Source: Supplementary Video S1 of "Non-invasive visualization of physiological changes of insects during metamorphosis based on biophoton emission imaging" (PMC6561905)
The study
The authors use a cooled CCD camera and a high-throughput lens in a light-tight box to image biophoton emission, the ultra-weak light that living tissue gives off spontaneously, from the swallowtail butterfly Papilio protenor during larval-pupal metamorphosis. No dye, reporter or illumination is used.

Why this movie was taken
It combines the images of one untreated animal, fixed as a pre-pupa on black paper at 25 °C, from 10 hr before to 5 hr after pupal ecdysis (time 0). Left: biophoton emission at 400–850 nm in pseudo colour; 181 images, each integrated for 5 min. Right: visual appearance of a different animal, for reference, starting 5 hr before ecdysis; this side is black in the first and last frames. Below: whole-body intensity (counts) against time, with the full curve drawn throughout; the red dot marks the current time and a vertical line marks time 0. A printed label gives the hour. Scale bar 10 mm. Head and tail are not labelled.

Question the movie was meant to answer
Does biophoton emission vary over time and across the body during pupation, and if so, when and where?

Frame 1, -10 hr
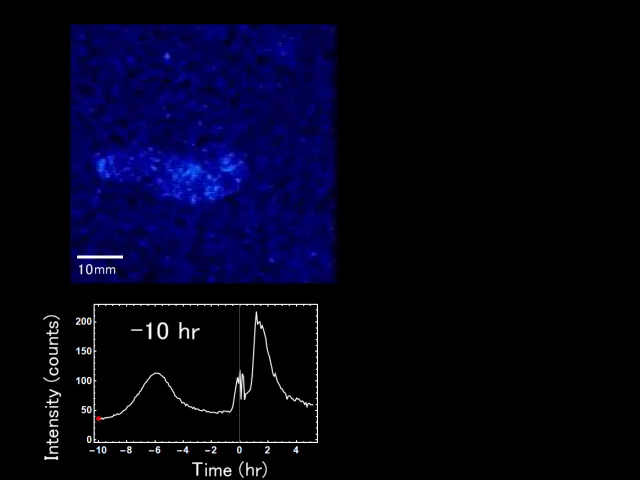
The swallowtail pre-pupa is a larva that has stopped feeding and is preparing to shed its last larval skin. Under that skin, in insects generally, the epidermis detaches from the old cuticle and secretes a soft pupal one, driven by a pulse of ecdysteroids; after ecdysis, oxidative enzymes such as phenoloxidases and laccase crosslink the new cuticle with quinones, hardening and darkening it. Muscles, tracheae, haemolymph and fat body supply the force, oxygen and fuel. Living tissue glows faintly when reactive oxygen species oxidise lipids, proteins or phenols, leaving excited carbonyls or singlet oxygen that release photons. The light therefore reports oxidative chemistry without naming the molecule or tissue, and pigment or cuticle can absorb some of it. The experiment asks whether this chemistry follows the steps of pupation, and where.

Ten hours before ecdysis, the animal is in a low-emission state: its whole body gives about 36 counts, the lowest stretch of the curve. Its roughly 32 mm body is still only just brighter than background, with somewhat stronger emission at the narrow end and in patches of the broader half. This probably reflects basal oxidative metabolism; the finest speckles are within photon noise and cannot be assigned to organs.

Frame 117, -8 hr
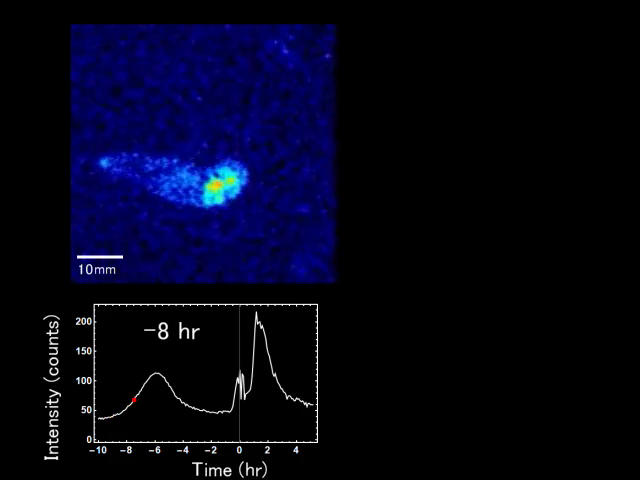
The pre-pupa has switched on strong oxidative chemistry mainly in one body region rather than raising its metabolism evenly. The broad end, probably head and thorax, begins to stand out about 8.5 hr before ecdysis and then brightens steadily, with two hot spots inside it. The narrow end stays at its earlier level and the middle gains only about a third, so the broad end supplies roughly three-quarters of the whole-body rise from about 36 to 68 counts (the plot puts this moment nearer -7.5 hr).

The fairly sharp edge toward the middle suggests a segmental boundary. Ecdysteroids circulate throughout the body, so a regional response implies that the tissues there differ in readiness. My guess is that thoracic epidermis, including the growing wing, leg and mouthpart tissues, is secreting pupal cuticle and oxidising phenols or lipids. A smooth rise over an hour or more argues against brief muscle contractions. Loosening of the old cuticle could also let more light escape, and emission alone cannot separate these.

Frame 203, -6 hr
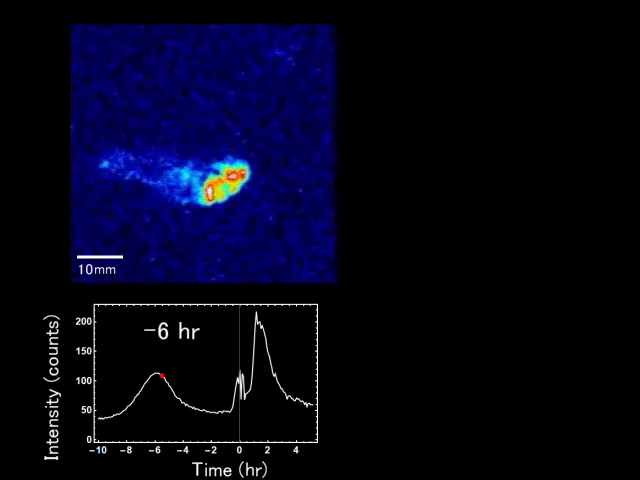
The front-end oxidative burst, if this is the head and thorax, has reached its maximum and is just turning over. Whole-body emission climbs smoothly from about 68 to 113 counts near -5.9 hr on the plot, then slips to about 109, while the narrow end stays near its earlier level; a faint patch just behind the bright region strengthens slightly.

Within the active region, chemistry is redistributed as well as intensified. The two hot spots first merge into a band, then the strongest emission settles at opposite ends of it, beside the middle of the body and near the broad tip. The outline barely moves, so different tissues probably peak at different times, perhaps as epidermal areas build or pre-harden pupal cuticle in sequence. Movement of tissue or fluid under the old skin remains possible.

The turnover suggests a timed pulse, limited by enzyme, substrate or hormonal state. Lasting cuticle loosening alone would not readily explain it, which weakens that earlier alternative.

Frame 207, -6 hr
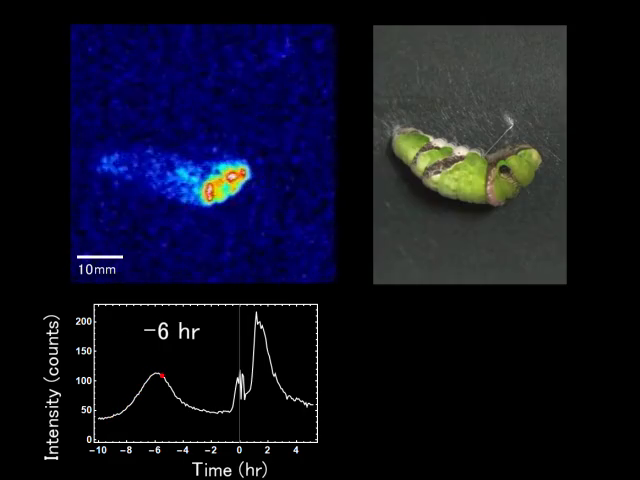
The oxidative burst is holding just past its maximum, at about 109 counts, with no real change in its pattern; the slight flicker in the abdomen is within noise. What is new is the anatomy. The reference pre-pupa, a different animal that lies in a similar pose, is held by a silk girdle and anchored at its narrow tail. Its eyespot, a thoracic marking in *Papilio* larvae, lies in the broad end, which supports reading the emitting region as head and thorax. The emission edge falls near the transverse band behind the eyespot, consistent with a boundary around the thorax–abdomen junction.

The reference larva's skin is still green, patterned and unsplit, so a burst at this stage probably occurs beneath intact larval cuticle and precedes visible tanning. That fits developing pupal epidermis or cuticle as the source, but does not prove it. Similar dark bands on the abdomen have no bright counterparts, so larval pigment alone seems an unlikely source, although it may absorb some light.

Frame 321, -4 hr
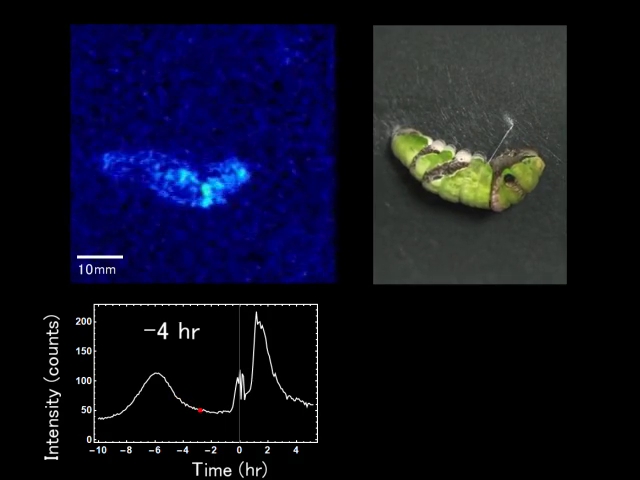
The front-end oxidative pulse has largely run down, well before the skin is shed. Whole-body emission falls from about 109 to 50 counts (the plot puts this moment near -2.8 hr), quickly at first and then in a slowing tail, as expected if an enzyme or its substrate is being depleted without renewal. The abdomen changes little, so the loss is almost entirely from the presumed head and thorax.

Tissues there shut down at different times: the area between the two hot spots dims first, then the head end, while a narrow strip near the thorax–abdomen junction lasts longest. This favours local control of the reaction over a single body-wide switch. A new absorbing pigment could also dim the light, but the reference animal's skin is still green.

Emission stays above its initial 36 counts, with the strip and a patch just behind it still standing out, so some oxidation persists. In other Lepidoptera, falling ecdysteroid permits ecdysis; this decline may accompany that fall, but the movie does not measure hormone.

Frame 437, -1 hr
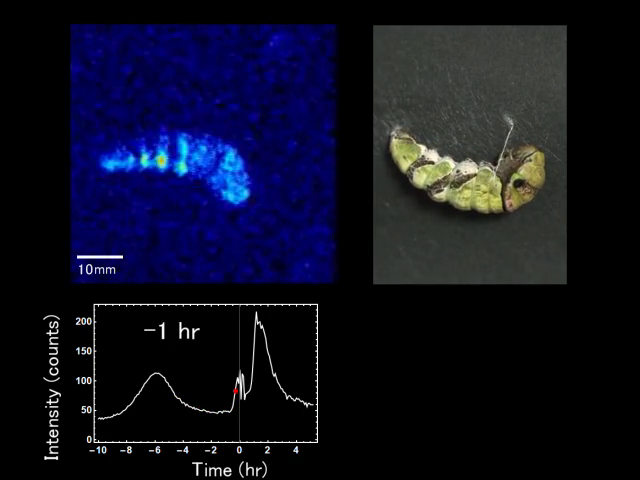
The animal passes from a quiet phase into what is probably the motor programme that sheds the larval skin. Emission holds near 46–50 counts while the strip at the thorax–abdomen junction fades, ending the first pulse; then, from about -0.6 hr on the plot, it climbs to about 82 by -0.3 hr.

This second rise has a different source: the abdomen now dominates, with hot transverse bands about 4 mm apart, a spacing that suggests segments. The bands appear while the body still holds nearly its angled pose; in the next exposures it swings into an arch, with the front end bent the other way, and the bands strengthen. The large change of posture is therefore not needed to make them. In another moth, a quiet prepupa begins rhythmic front-to-back abdominal contractions that strengthen before ecdysis (PMC8950211), so working muscle and its respiration could contribute. Folded skin, or new cuticle showing through loosened old skin, could also produce bands, and a 5-min integration blurs individual contractions.

The reference animal's skin turns dull yellow-olive and creases between segments, consistent with the old cuticle coming loose, but no split is visible.

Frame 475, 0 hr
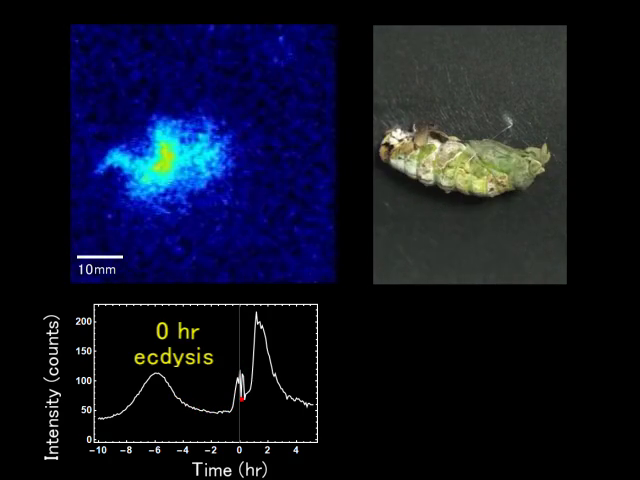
The pre-pupa sheds its larval skin. In the reference animal the abdominal skin starts to slide tailward first, its dark bands breaking up and white dorsal patches stretching while the head and thorax still hold their pose. Then the body straightens, the skin opens over the thorax, the eyespot skin slides backward, and pale green pupal surface emerges; by ecdysis most of the pupa is exposed, with the old skin bunched at the tail.

In the imaged animal, the abdominal bands first intensify in place, most strongly toward the thorax. They then shift tailward and crowd together by about a fifth as the tail region brightens and the front dims, consistent with skin being pushed back or a shortening abdomen. Bands staying sharp through earlier 5-min exposures argue against large travelling contractions then, though repeated local muscle work remains possible.

At ecdysis, emission smears into a broad fan from the narrow end, so the body probably swings about its tail anchor. The plotted count reaches about 118 and then falls to 68 within minutes, but the light summed over the image is higher in the smeared exposure than in the one before it. The fall is therefore not a chemical switch-off; it probably reflects light spread or carried outside the region counted as body.

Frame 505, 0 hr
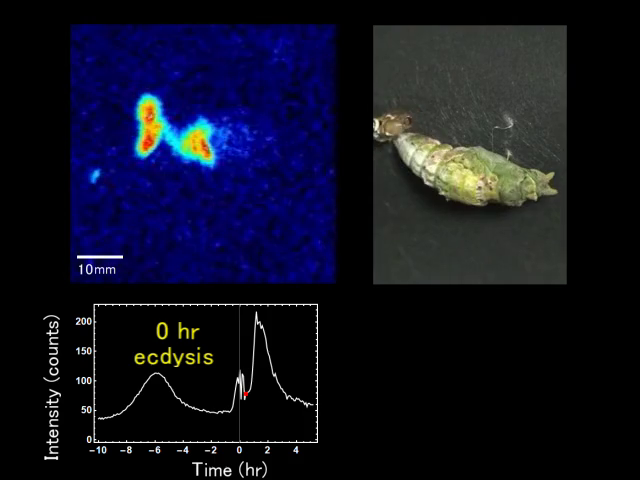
The animal is finishing ecdysis by separating from its larval skin. In the reference animal, abdominal wriggling works the tail tip free, leaving the old skin as a brown crumpled lump behind it.

In the imaged animal, emission splits into two bodies joined by a narrow bridge. The sharp, roughly 14 mm one nearer the former tail anchor barely moves and is probably the bunched skin. The other changes shape and position, as expected for a pupal abdomen still wriggling, with its faint front half smeared by motion. A separate spot near the old anchor could be residue.

If so, the cast skin gives nearly half of the light in the image without living tissue, probably through oxidation of residual moulting fluid or cuticle enzymes newly exposed to air. Dead plant seed coats likewise emit oxygen-dependent light (PMC5031227). This weakens muscle as the main source of the earlier abdominal bands, since a glow carried by the skin itself could explain both. The plotted count swings from about 112 to 68 and back to 78 (near 0.4 hr on the plot), yet the summed light in these exposures varies by only about a tenth. The swings therefore probably show the skin and the moving front leaving or entering the measured body area, rather than bursts of chemistry.

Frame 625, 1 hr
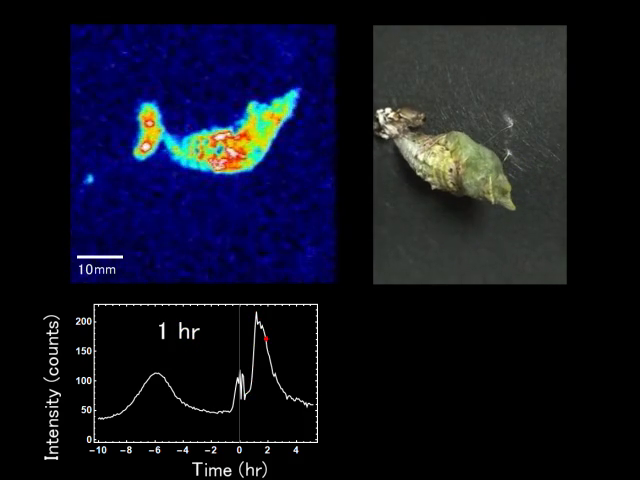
The new pupa launches its strongest oxidative burst, probably as its soft cuticle begins to harden. Whole-body emission climbs from about 78 to 217 counts within 0.8 hr, then eases to 172 by about 1.85 hr on the plot. The plotted curve runs roughly 15 min ahead of the images here, so the order of regions must be read from the images. In other insects, bursicon promotes this hardening after ecdysis, but no hormone is measured here.

The imaged pupa's wriggling largely stops by 1.2 hr, leaving a sharp, nearly fixed outline in which real changes show. The tail half of the abdomen, already bright, gains only about a fifth and peaks first. The surge itself comes from a bright rim around a dim mid-body pocket and from the thorax just ahead of it; the head end, still faint then, fills in last, by about 1.7 hr, while the tail half fades. So the front's earlier faintness was partly low emission, not only smearing. The tail-to-head order suggests regional cuticle maturation; the pocket may be a wing case, but I cannot confirm that.

The presumed cast skin glows almost steadily without joining the surge, which therefore belongs to the living pupa. The reference pupa shortens in outline while flexing repeatedly between a longer and a shorter pose, so its cuticle is still pliable. It stays pale green, but *Papilio* pupae can be green or brown (PMC8852814), so hardening need not show as darkening.

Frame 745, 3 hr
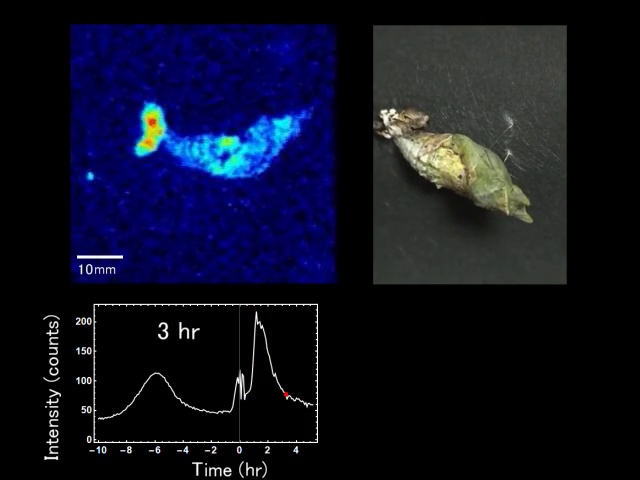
The pupa's post-ecdysis oxidative burst is running down, probably as the pool of oxidisable substrate in the new cuticle is used up or its enzymes lose activity. Whole-body emission falls from about 172 to 77 counts by 3.3 hr on the plot, quickly until about 2.4 hr and then more slowly. The head end and tail half fade first. The rim around the mid-body pocket was among the first areas to surge and is the last to dim, shrinking to two weak patches, so it reacts for longer, perhaps because its cuticle is thicker or richer in substrate.

The presumed cast skin loses about a third of its light while the pupa loses more than half, and is now the brightest object per area. Its slower decline shows that the pupa's is not a camera effect. The reference pupa shows no general darkening that would absorb the light, although fine dark streaks appear on its wing or thoracic surface and its green starts to dull, so a little pigment is forming locally.

Both pupae slowly extend their front ends as the bend opens. The cuticle is therefore probably still pliable after the peak.

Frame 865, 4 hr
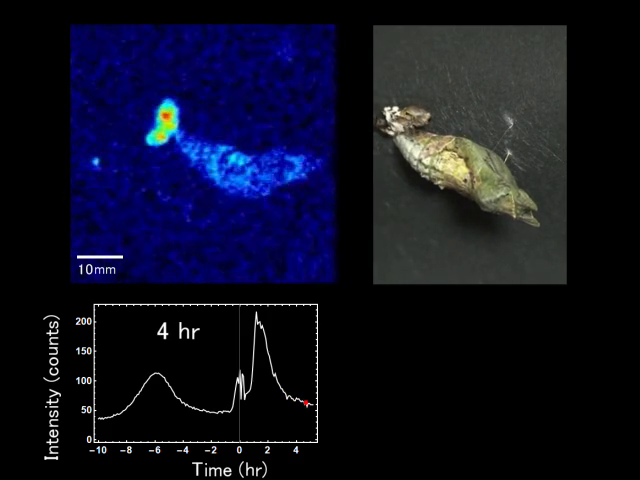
The new pupa is settling into the slow tail of its post-ecdysis burst, with the fast oxidative reaction largely spent and no new wave starting. Whole-body emission slips only from about 77 to 63 counts by roughly 4.7 hr on the plot. The pupa dims almost everywhere: the lower mid-body patch merges into its surroundings early, a small patch near the head lasts until about 4.3 hr, and the upper mid-body patch survives weakly.

Residual cuticle crosslinking plus basal metabolism could sustain this glow. The cast skin remains much brighter per area and gives about a third of the light in the image, but since ecdysis the plotted count has followed the pupa's own light more closely than pupa and skin together. The 63 counts are therefore probably mostly the pupa's.

The skin, the separate spot and the pupa shift together, mostly in one sudden step of about five degrees near 3.6 hr that blurs an exposure. A wriggle by the pupa tugging on a shared silk pad could do this, as could a moving mount. The pupa's bend also opens by nearly ten degrees beyond the total turn, and the reference pupa lengthens slightly without general darkening. The body therefore probably remains flexible.

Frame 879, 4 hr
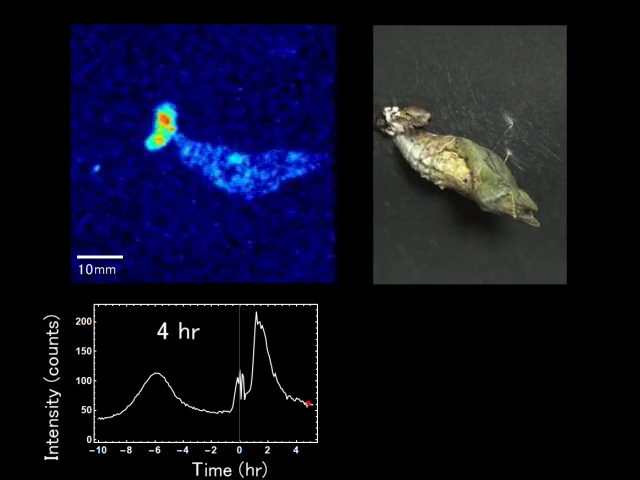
The new pupa stays in the slow tail of its post-ecdysis burst, with no new wave of oxidation starting. Whole-body emission goes from about 63 counts to 61 near 4.9 hr on the plot, and a brief dip to just under 60 is no larger than nearby flicker. The upper mid-body patch keeps its place, but its apparent sharpening is within noise. Levels remain above the starting 36 counts, and the pupa's own light, without the cast skin, is still above that of the pre-pupa at -10 hr.

The separate spot, cast skin and pupal head shift as if the whole assembly turns back by roughly three degrees about the pupa's middle. This supports a moving mount or slow turn rather than fresh bending, so there is no clear shape change over these 10–15 minutes. Stiffening cuticle would fit, but so would a resting animal. The reference pupa does not visibly change further. In another *Papilio* species, pupae were kept at least 10 hr after ecdysis before their colour was treated as fixed (PMC8852814), so its final colour is probably not yet decided here.

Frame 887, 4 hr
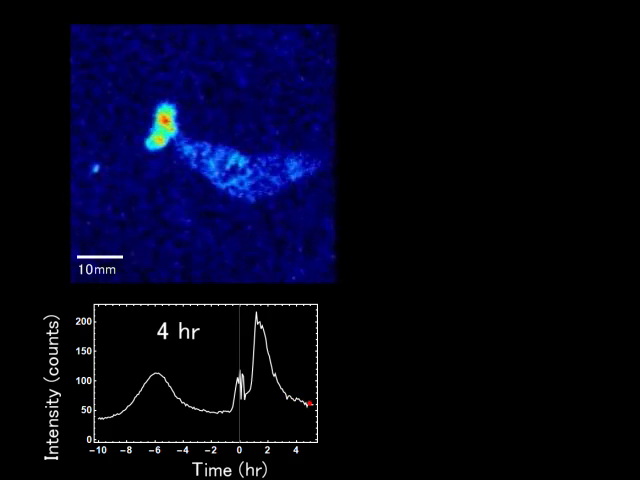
The pupa does not visibly change over these last few minutes. It remains in the low tail of its post-ecdysis burst at about 61 counts (near 4.9–5 hr on the plot), with no new oxidative wave. The upper mid-body patch looks more diffuse again, which fits its earlier sharpening being noise. The cast skin still outshines the pupa per area, but the pupa alone emits more than the pre-pupa did at -10 hr, so part of the excess is its own. The reference record simply ends here, with its pupa a duller green marked by a few dark streaks but not generally darkened. A *Papilio* pupa may stay green (PMC8852814), so this neither shows nor excludes hardening, and the movie cannot link either main burst to it.

Across the recording, this animal's emission varies in both time and place: a front-end pulse near -6 hr, abdominal bands around ecdysis, and a larger pupal burst near 1.2 hr that moves between regions. Staged cuticle oxidation is my best explanation for the first and last, but identifying the chemistry would need spectra or enzyme inhibitors.

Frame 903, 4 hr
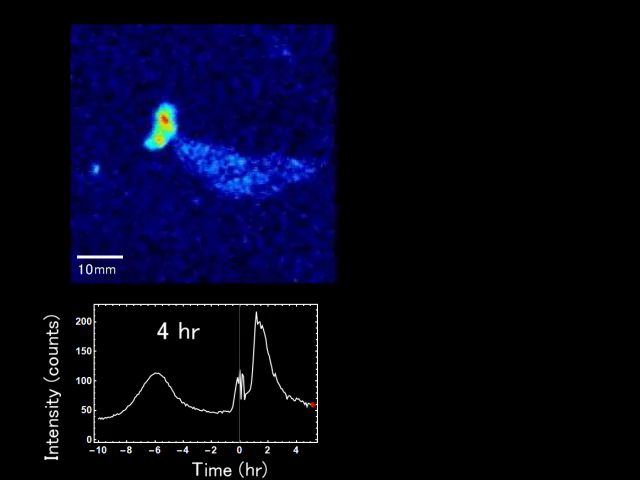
The pupa stays in the low tail of its post-ecdysis burst, and no new oxidative wave starts before the recording ends. Whole-body emission is level at about 60 counts near 5.2 hr on the plot, so the fast reaction is spent and a slower one, probably residual cuticle crosslinking plus basal metabolism, persists. The upper mid-body patch no longer stands out from its surroundings in the final image, but one faint exposure cannot separate true fading from photon noise. The pupa's ventral or dorsal margin shifts by a millimetre at most, too little at this dim edge to show bending or stiffening.

The cast skin keeps its two hot spots and remains several times brighter per area than the pupa. Its chemistry therefore outlasts the pupa's burst without any living epidermis to renew it, which fits slow oxidation of residual moulting fluid or old cuticle. Whether the pupa ever returns to its starting level lies beyond this movie.

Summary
A swallowtail pre-pupa builds pupal cuticle beneath its larval skin, sheds that skin, then hardens the new surface. Oxidation in tissue and cuticle releases faint light, so emission tracks oxidative chemistry without naming molecules. At -10 hr the animal glowed weakly (about 36 counts). From about -8.5 hr, one end, probably head and thorax, brightened far more than the rest. Whole-body emission peaked near 113 counts at -5.9 hr and decayed to about 46–50 by -1 hr, while the reference animal's skin was still unsplit. From -0.6 hr the abdomen lit up in segment-like bands, which then crowded tailward. Around ecdysis, counts swung between about 118 and 68 as the body moved and a bright body, probably the cast skin, separated; the light summed over the images shows no matching fall. The pupa then produced the largest burst, about 217 counts near 1.2 hr, peaking in the tail half first, then mid-body and thorax, then the head end, before fading to about 60 by 5 hr. Staged cuticle maturation probably drives the two main bursts; muscle work, movement and escaping light may contribute around ecdysis.

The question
Yes: in this animal, emission varies over both time and place. The -6 hr frame shows the first pulse concentrated in the presumed head and thorax, against the dim -10 hr frame. Frames just before ecdysis show abdominal bands; the 0 hr frame shows emission split between pupa and presumed cast skin. Frames from 1–2 hr show the largest burst shifting between regions, and the 4 hr frames show its decay. The movie answers clearly for the two main bursts, but only partly around ecdysis, where movement and shed skin alter the counts and the curve runs about 5–15 min ahead of the images. The study's companion movie of four animals, apparently including this one, shows the same order of front-end pulse, abdominal bands, bright separate body and pupal burst. Anatomy is inferred from a different animal, and the cause remains unidentified.

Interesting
1. The presumed cast skin gives nearly half of the light just after ecdysis, fades to about half by 5 hr, and is then still several times brighter per area than the pupa. Residual moulting fluid or cuticle enzymes may keep oxidising without living cells. I am fairly confident of the glow, less of its source. Image isolated skins after rinsing, heating, or in nitrogen.

2. The first pulse is concentrated at the front and ends hours before ecdysis. Thoracic epidermis may mature earlier than abdominal epidermis, perhaps pre-hardening cuticle needed for ecdysis. Confidence is high for the pattern, low for the cause. Dissect both regions at -6 hr, compare phenoloxidase and laccase activity, and test inhibitors or shifted ecdysteroid timing.

3. After ecdysis, the rim around the mid-body pocket surges early and dims last, while the head end brightens later and fades sooner. Local cuticle thickness or substrate supply may set each region's timing. I am moderately sure, since the body was still moving during the rise. Map cuticle stiffness and catechols alongside emission, and block bursicon.

